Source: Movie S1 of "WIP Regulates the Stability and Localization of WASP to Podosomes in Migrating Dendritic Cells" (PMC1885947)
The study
The authors compare wild-type dendritic cells with cells lacking WIP (WASP-interacting protein), a binding partner of the actin regulator WASP. They examine adhesions to the substratum, actin organisation, cell shape and movement. Dendritic cells can make several types of adhesion, including podosomes and focal contacts.

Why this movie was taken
It is the wild-type reference for a matching film of WIP-deficient cells. Untreated wild-type dendritic cells were plated on poly-L-lysine-coated glass coverslips in viewing chambers and filmed live by interference reflection microscopy. There is no fluorescent marker; in this method, areas of the cell lying very close to the glass generally look dark, and more distant areas look lighter. Single greyscale panel, with no labels, clock or scale bar. Images were taken 10 s apart and are displayed at 10 frames per second; 45 frames make about 7 min. Pixel size is not given. The genotype comes from the caption, not from a label in the frames.

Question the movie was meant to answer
How do the contacts with the glass and the cell edges of a wild-type dendritic cell behave over time, and does the cell change shape or position?

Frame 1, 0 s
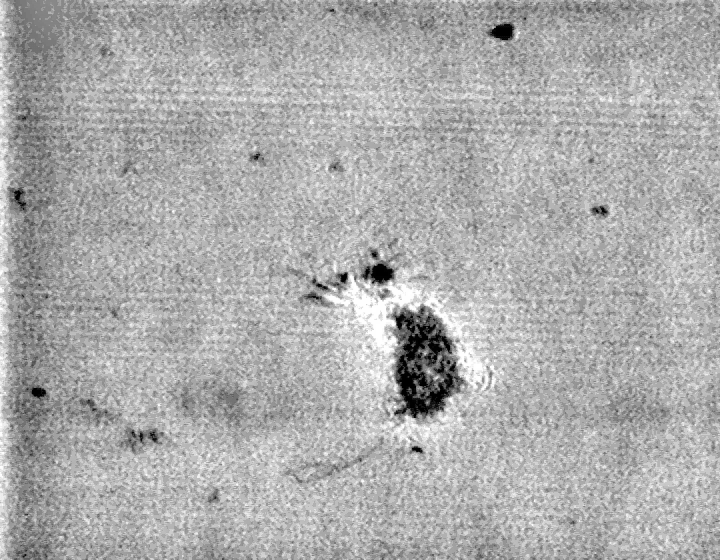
A wild-type dendritic cell is holding on to the glass through two separate sets of contacts, with a raised stretch of cell between them. Interference reflection shows only its underside: a compact, mottled dark area where the membrane lies close to the glass, and, beyond a bright zone of wider separation, a dense patch with several short streaks at the far margin. The streaks fan outward, as focal contacts or the tips of small protrusions would. The mottling means the gap varies over short distances; a podosome cluster could produce this, but without an actin or vinculin marker it could equally be uneven close contact. Fringes beside the main contact suggest membrane sloping up from the glass. Two things already lie on the glass on the side opposite the streaks: a faint, thin looped outline, which may be a process or trailing membrane, and a small dark speck just beyond the raised margin, either a deposit or an isolated point contact.

In dendritic cells, WASP drives Arp2/3-dependent actin branching, which builds podosome cores, and WIP binds WASP and protects it from degradation. Podosomes typically turn over within about 30 s to 5 min (PMC3397550), letting a cell remodel its adhesion as it extends and retracts its edges. This film sets the normal behaviour against which loss of WIP will be judged. The cell looks polarised, but one frame cannot show which end leads, or whether it moves.

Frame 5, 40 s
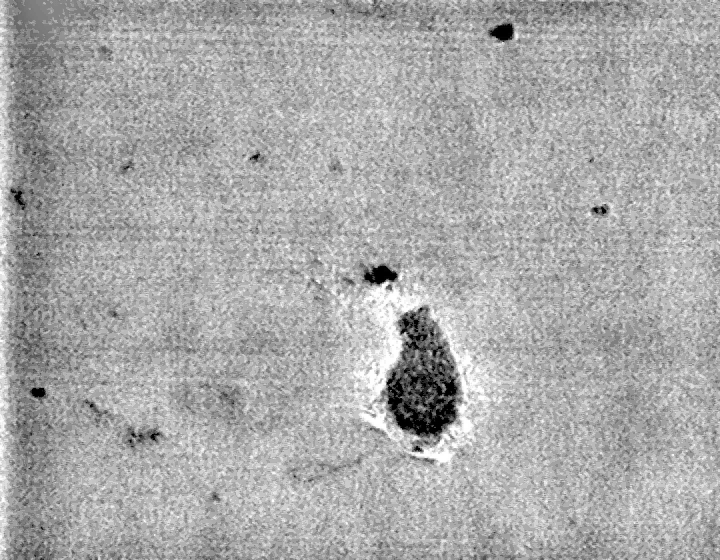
The cell now shows its polarity: it is extending away from the streaked margin while letting go there. Within 20 s the end of the main contact opposite the streaks broadens and then keeps advancing, turning the oval into a pear, while the end nearer the streaks narrows and pales as its membrane probably lifts slightly. That end has hardly moved, so the cell has elongated rather than travelled.

At the advancing end, a thin close-contact line appears ahead of the main contact at 30 s, beside the speck that was already on the glass, and is replaced by bright, folded edges at 40 s. This suggests a lamella that touches down briefly and then lifts or ruffles, probably driven by branched actin. The speck has not moved, and the cell is starting to extend over it.

The streaks fade over the same 40 s, but the dense patch beside them persists as a likely rear anchor. Their loss makes retraction fibres or disassembling rear adhesions more likely than the growing protrusions I allowed earlier. No discrete podosomes can be followed within the shifting mottling.

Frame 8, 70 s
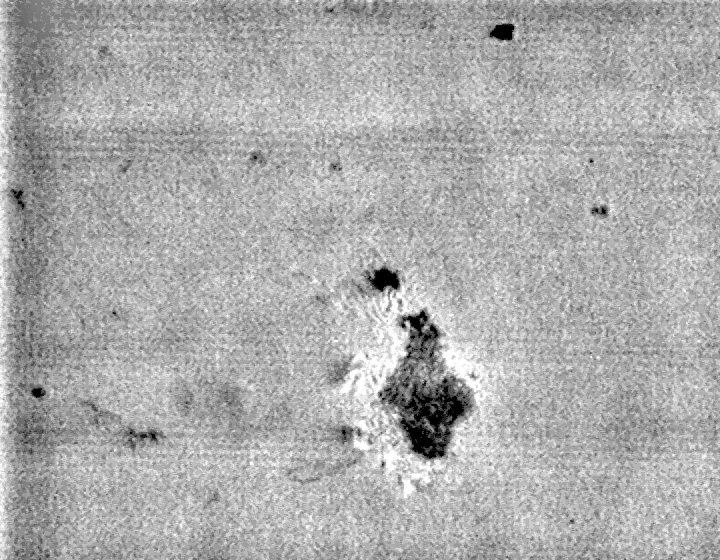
The cell is now probing on several sides and converts only some of those protrusions into adhesion. From 50 s a thin lamella sweeps out from one flank of the broad end, its raised, folded rim reaching furthest at 60 s. By 70 s that rim has broken into ragged folds with small dark spots at the margin, probably brief touchdowns, and the main contact has not spread beneath it. On the opposite flank, where a raised margin already lay, close contact fills in as a blunt lobe by 70 s, while the front tip has also advanced. Actin polymerisation probably pushes these sheets out, and those that fail to adhere ruffle or fold back.

The rear part of the contact thins to a neck, so the pear becomes an angular, lobed shape. Its rear tip and the dense patch beyond stay nearly in place, supporting a rear anchor: the cell is still reshaping more than travelling. The dark mottling rearranges between frames, again without traceable podosomes.

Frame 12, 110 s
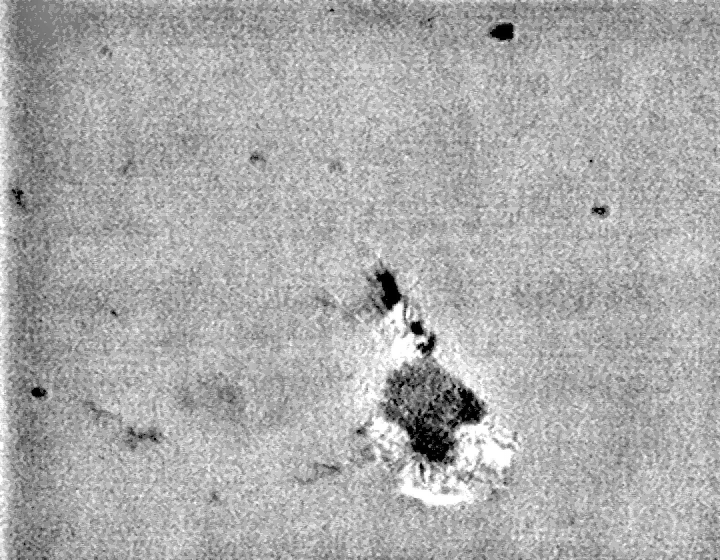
The cell is now peeling its rear off the glass and, shortly afterwards, spreading a new front. The neck breaks away from its end, leaving an isolated contact by 80 s, and thins further until two small remnants sit behind the main contact at 110 s. The dense rear patch stays fixed at its outer end but lengthens toward the cell body, consistent with a rear anchor under pull, probably from actomyosin contraction, although contact could also be spreading along the tail.

The earlier flank lamella withdraws by about 90 s, when the front has little raised margin. A broad sheet then bursts out beside the front lobe at 100 s and by 110 s extends around the front, with folds and a bright, lifted rim. Branched actin assembly probably drives it. Close contact has barely advanced beneath it, so protrusion is outrunning adhesion. With its rear edge drawn forward and one front lobe edging outward, the main contact is starting to shift, beyond simple reshaping, although the anchor still holds.

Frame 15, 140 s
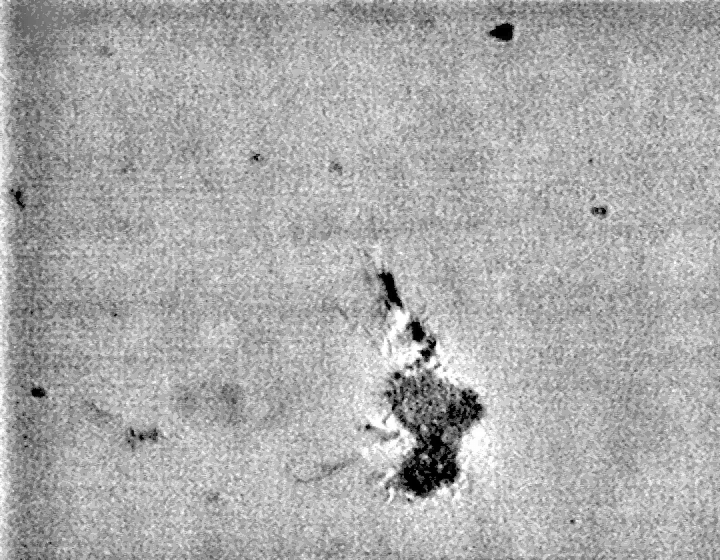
The cell is now turning its latest protrusion into adhesion: close contact grows forward beneath the sheet that had outrun it. A narrow tip pushes out by 120 s, widens by 130 s and spreads sideways into a blunt lobe by 140 s, reaching about where the lifted rim had been but not clearly beyond it. Meanwhile that rim shrinks, and the flank sheet, after a spot of apparent touchdown at 120 s, withdraws without adhering. Branched actin probably supplied both sheets, with new adhesions retaining only the front one.

The new lobe is darker than the older contact behind it, so its membrane probably lies closer to the glass; a waist now separates them. Its dark speckle could include podosomes, but none persists traceably between frames.

At the rear, the anchor narrows, leaving faint fibres beyond its outer end that suggest partial release under tension. The neck remnants persist. The main contact's rear edge holds until 130 s and then recedes slightly by 140 s, less than half as far as the front has gained, so the contact keeps shifting forward but mainly by elongating.

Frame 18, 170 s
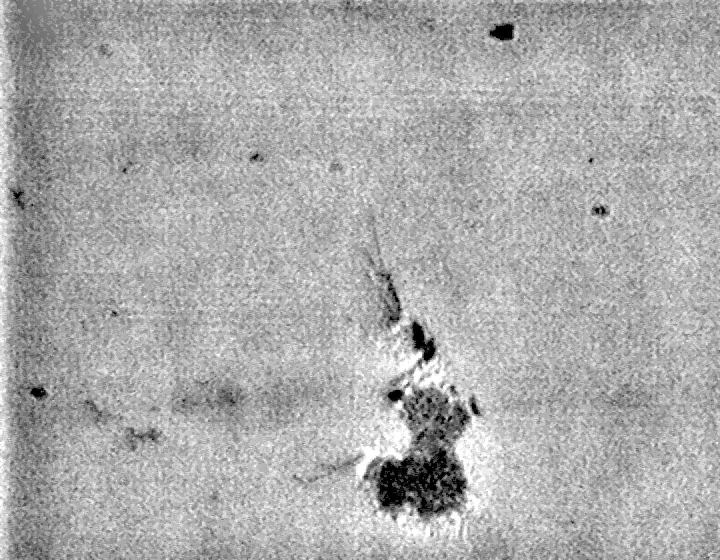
The wild-type cell is now moving its adhesion from the old contact into the new front lobe, with the rear following almost as fast as the front advances. By 150 s the lobe spreads sideways while a raised, folded sheet extends beyond it. By 160 s close contact fills part of that space, and the lobe then grows more slowly, repeating protrusion followed by adhesion. Branched actin probably drives the sheet.

Behind the waist, the older contact pales and shrinks from both flanks and from its rear edge. It leaves a compact dark spot at one corner and a short streak on the opposite flank by 170 s, suggesting that firmer adhesions outlast the membrane peeling around them, perhaps focal contacts.

The rear anchor thins through 160 s, then loses much of its darkness by 170 s, leaving pale, streaky contact and fine fibres. This suggests loosening, probably under contractile pull, but the neck remnants still hold. The front lobe's dark speckle still shows no podosome that I can follow.

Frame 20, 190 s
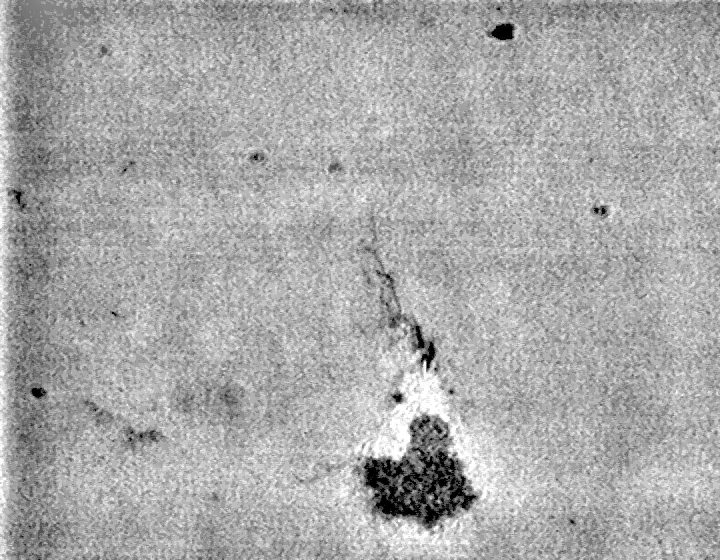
The wild-type cell is completing the transfer of its adhesion to the front, mainly by releasing the back: the old contact's rear edge retreats steadily while the leading edge gains less ground. The old contact shrinks to a rounded knob on the front lobe, and the lobe spreads mostly sideways, reaching the base of the thin flank process by 190 s. Its raised, folded rim diminishes as close contact fills in, again suggesting that an actin-driven sheet is being secured by adhesion.

The compact spot and flank streak left behind do not travel with the receding membrane. The spot shrinks in place, and the streak is largely gone by 180 s, leaving at most a dot. This supports small, firm adhesions that outlast peeling and then disassemble or detach, though their type remains unproven.

The lifted membrane now tapers toward the neck remnants, which narrow into streaks, while the rear anchor thins to fibres. This fits a tail under contractile tension, still tethered. Shifting mottling still reveals no traceable podosomes.

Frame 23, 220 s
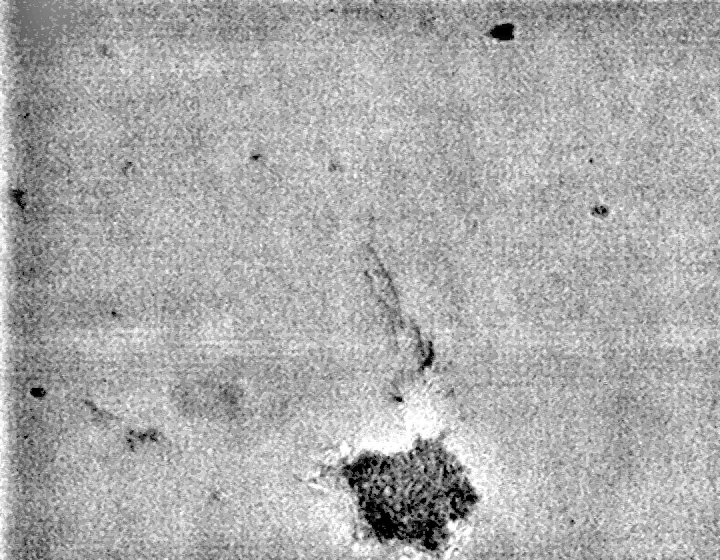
The wild-type cell is finishing the release of its old contact and now gains ground again at the front, so its adhesive area is travelling rather than only changing shape. The rear knob shrinks to a blunt corner of a broad, many-sided contact, its retreat slowing after 210 s. The front edge moves little until 210 s, then advances clearly by 220 s with folded membrane ahead of it. One side of the lobe spreads while the other stays put, so protrusion is local.

On the spreading side, a curved dark line appears at 210 s beyond a bright gap, then gives way to ragged folds and a small tongue of contact by 220 s. This is probably a lamella rim touching down and then partly folding back, though a sharply curved fold could give a similar interference fringe.

The compact spot dwindles in place and the neck streaks thin, but both stay on the glass, as do the rear fibres. The tail is probably still tethered while the body moves on, although fibres left behind on the glass would look the same.

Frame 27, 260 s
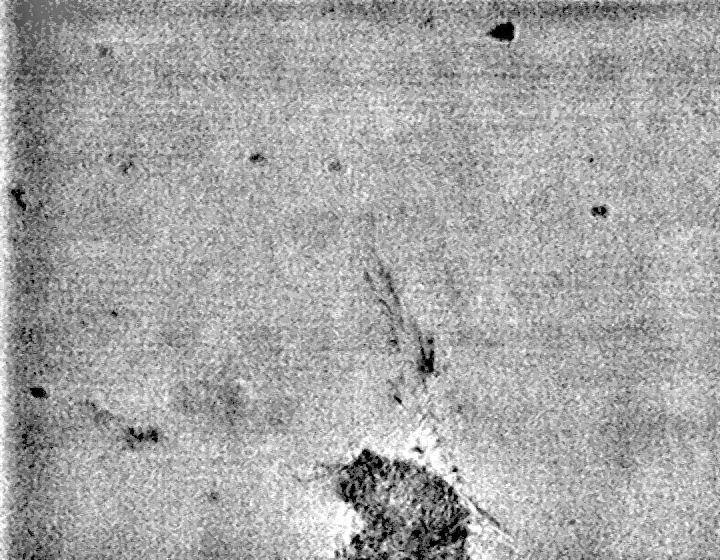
The wild-type cell carries its adhesion forward while peeling the back and one rear flank. A tongue of close contact reaches the edge of view at 230 s, and a broad front has followed by 240 s, so front progress can no longer be measured. The rear corner nearest the neck flattens by 230–240 s, then its flank is cut obliquely away by 260 s, while the opposite corner holds. As the rear membrane recedes, the small dark speck that lay on the glass before the cell advanced comes back into view from 240 s, at the same place. It is therefore not an adhesion made by this retreat. A second spot, newly exposed on the peeling flank by 260 s, has no such forerunner and may be a firm adhesion outlasting the peeling. The older contact's interior pales, probably lifting before release.

Beside the peeling flank, the curved rim of a raised sheet at 250 s straightens into a thin line by 260 s, so the taut edge of a folding lamella is more likely than a retraction fibre.

The lifted tail narrows into fine strands, yet the neck contact becomes a compact, dark fork, and the earlier compact spot and rear fibres persist, so the thinning of the residual contacts has paused. Their type is unproven, and no podosomes are traceable.

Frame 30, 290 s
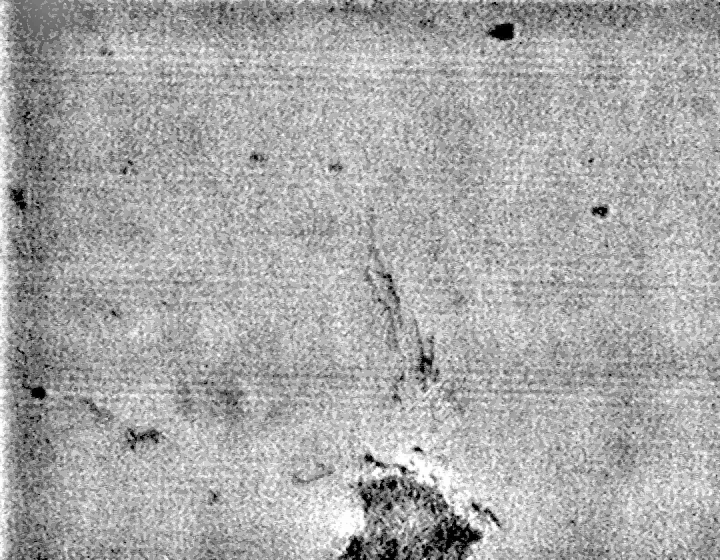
The wild-type cell is now freeing the rear corner that had held, after first peeling the flank beside it. Between 260 and 280 s that flank draws inward while the corner stays fixed as a sharp, dark peak. By 290 s the membrane behind it has lifted, leaving a spot and thin line of close contact across a bright gap. The slow narrowing followed by abrupt release fits a firm adhesion under contractile pull, possibly a focal contact, outlasting weaker surroundings.

On this side, the withdrawing contact separates from the thin looped process, which now stands alone as a hooked loop. Its outer curve lies where it did at 0 s, so it is a strand that was already on the glass and that the cell partly covered, rather than a fibre drawn out by this retraction. On the opposite side, the straight line gives way to short streaks by 270 s while close contact spreads sideways further forward, so peeling and spreading proceed together.

The small spot exposed on the peeling flank at 260 s is gone by 270 s, while the pre-existing speck is unchanged. The neck fork loosens into finer strands yet holds, as do the rear fibres, so its compaction was transient. No podosomes are traceable.

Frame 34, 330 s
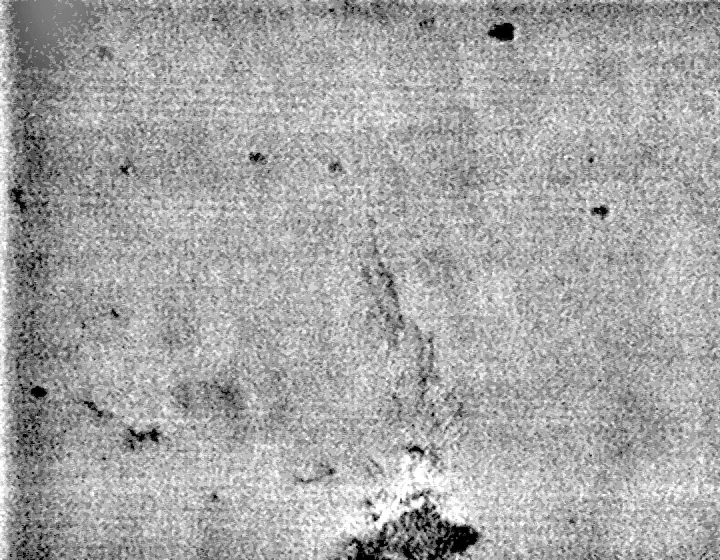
The wild-type cell keeps peeling its rear, and small adhesions left behind now give way at different times. The contact's rear margin recedes over the whole interval, most on the flank next to the freed corner, which is cut obliquely until the contact becomes a wedge pointing at the tail. The opposite corner stays put and darkens, so release remains local and that corner may bear more of the load.

The line left by the freed corner breaks into dots by 310 s and leaves only faint traces by 330 s; the streaks on the other flank vanish by 310 s, and the compact spot shed earlier near the neck has almost faded by 320 s. Detachment or disassembly would fit equally. The speck nearest the tail stays, now with an arc-like outline at the tip of the lifted membrane, but it was on the glass before the cell arrived, so its persistence says nothing about how firmly the cell adheres.

The neck fork pales into strands, whereas the rear fibres neither move nor clearly weaken. They may be a tether or membrane left on the glass. The hooked loop also stays in place, suggesting it is still stuck to the glass. No podosomes are traceable.

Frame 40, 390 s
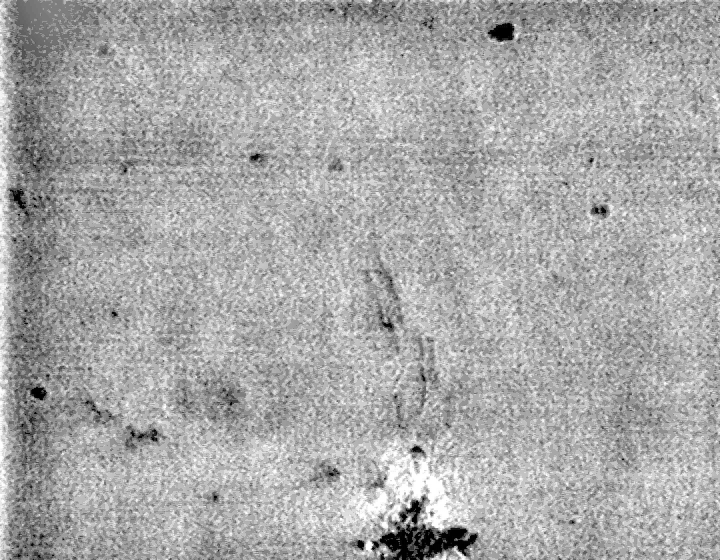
The wild-type cell goes on peeling its rear steadily, then partly re-contacts the glass there. By 360 s the wedge pointing at the tail has receded to a slanted, nearly flat margin. Scattered dark dots behind it gather into a separate patch under the lifted membrane by 370–380 s, and by 390 s this has joined the main contact as a narrow, dark spike directed at the tail, with bright, separated membrane on both sides. The membrane probably sagged or was pulled back toward the glass between lifted flanks, so release is not strictly one-way. The opposite corner still holds, now as a dark arm, while a bright gap opens along its forward side from 340–350 s; this fits a firm adhesion resisting contraction as membrane lifts both behind and ahead of it.

The tail fibres hold their positions as fine paired lines but grow fainter, which suits thin membrane left on the glass as well as a tether. The hooked loop shortens from its outer end toward the cell and condenses into a compact patch, probably slack membrane collapsing onto an attachment. No podosomes are traceable.

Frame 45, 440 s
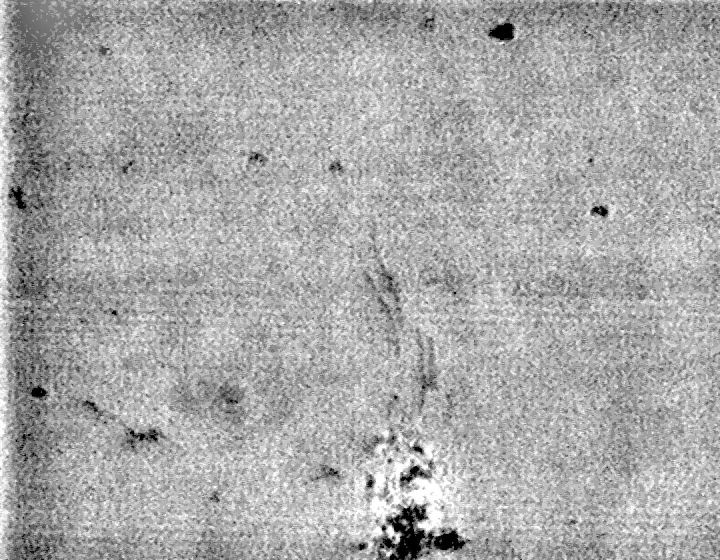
The wild-type cell reverses its behaviour at the rear: instead of only peeling, it pushes lifted membrane back toward the tail and begins to re-adhere there. The bright, separated membrane changes little until 400 s, then spreads past the speck on the glass from 410 s, with a folded rim at 420 s. By 430–440 s, dark patches break up this area around and behind the speck, and the largest lies between it and the main contact. Renewed actin-driven ruffling with patchy touchdown is likely, although slack membrane settling, or fringes from steep folds, could look similar.

The main contact meanwhile narrows at its flanks and its holding arm shortens, so peeling continues locally. The tail fibres and collapsed loop stay in place, whether or not they are still joined to the cell.

Over the film, adhesion has clearly moved away from the tail through local protrusion, attachment and uneven release, with changing cell shape. The patches resemble irregular contacts more than podosomes, none of which I could follow.

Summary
A wild-type dendritic cell moves its adhesive area by repeatedly protruding, attaching and peeling. At first it elongates: the end away from the rear anchor advances by 40 s while the other end barely moves. Thin sheets, probably driven by branched actin, sweep out at 50–70 s and 100–110 s. Some fold back, but close contact fills in beneath the front sheet at 120–170 s. The old contact then shrinks toward the new lobe (150–220 s), probably under actomyosin contraction, leaving a tapering lifted tail, thin fibres and small persistent contacts. The front leaves view at 230–240 s. The rear continues to release unevenly: one corner holds until about 290 s, and small contacts left behind disappear at different times. From 370 s a narrow contact reappears at the rear, and at 410–440 s lifted membrane spreads back toward the tail with patchy touchdown. WASP and WIP activity is not visible here; their roles in actin assembly come from other work.

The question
The contacts are dynamic: they spread locally, fade, break into small remnants and sometimes re-form. The edges alternately protrude, fold and withdraw, and the cell changes from oval to pear-shaped, lobed, then wedge-shaped (0, 40, 110, 190, 330 s). It also changes position: the main contact still covers about a third of its starting area at 140 s and none of it by 190 s, and from 230 s it lies partly out of view. In the matching film of a WIP-deficient cell, by contrast, the contact still covers about nine tenths of its starting area after 440 s. The movie answers the question clearly for contact turnover and shape, but only partly for movement, because the front is lost after 230 s and there is no scale. Adhesion types remain unresolved: the mottling in the contact largely rearranges within 10 s, faster than known podosome turnover (half-life 30 s to 5 min, PMC3397550), so no podosome could be followed, which does not show their absence. One cell cannot establish normal variation.

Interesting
First, small contacts stay nearly fixed as surrounding membrane peels, then vanish at different times (170–330 s). They may be focal contacts with differing strength or load. I am confident of the behaviour, not the type. One lasting spot near the tail must be left out: it lay on the glass at 0 s, before the cell advanced over it, so it is probably a deposit. Film vinculin or paxillin with interference reflection, then inhibit myosin.

Second, fine fibres mark the old anchor from 190 to 440 s, and the thin loop beside the cell was already on the glass at 0 s, keeping its outer curve until about 340 s before shortening into a compact patch. The cell may leave membrane on the glass, as other migrating cells leave retraction fibres (PMC9786993), so these structures need not still be tethering it. Persistence is clear; continuity with the cell is uncertain. A membrane dye with photobleaching at the fibres would test it.

Third, the retracting rear protrudes again late (410–440 s). This could be a polarity reversal or settling of slack membrane; my confidence is low. Longer, wider filming with an actin reporter and Arp2/3 inhibition would distinguish these.

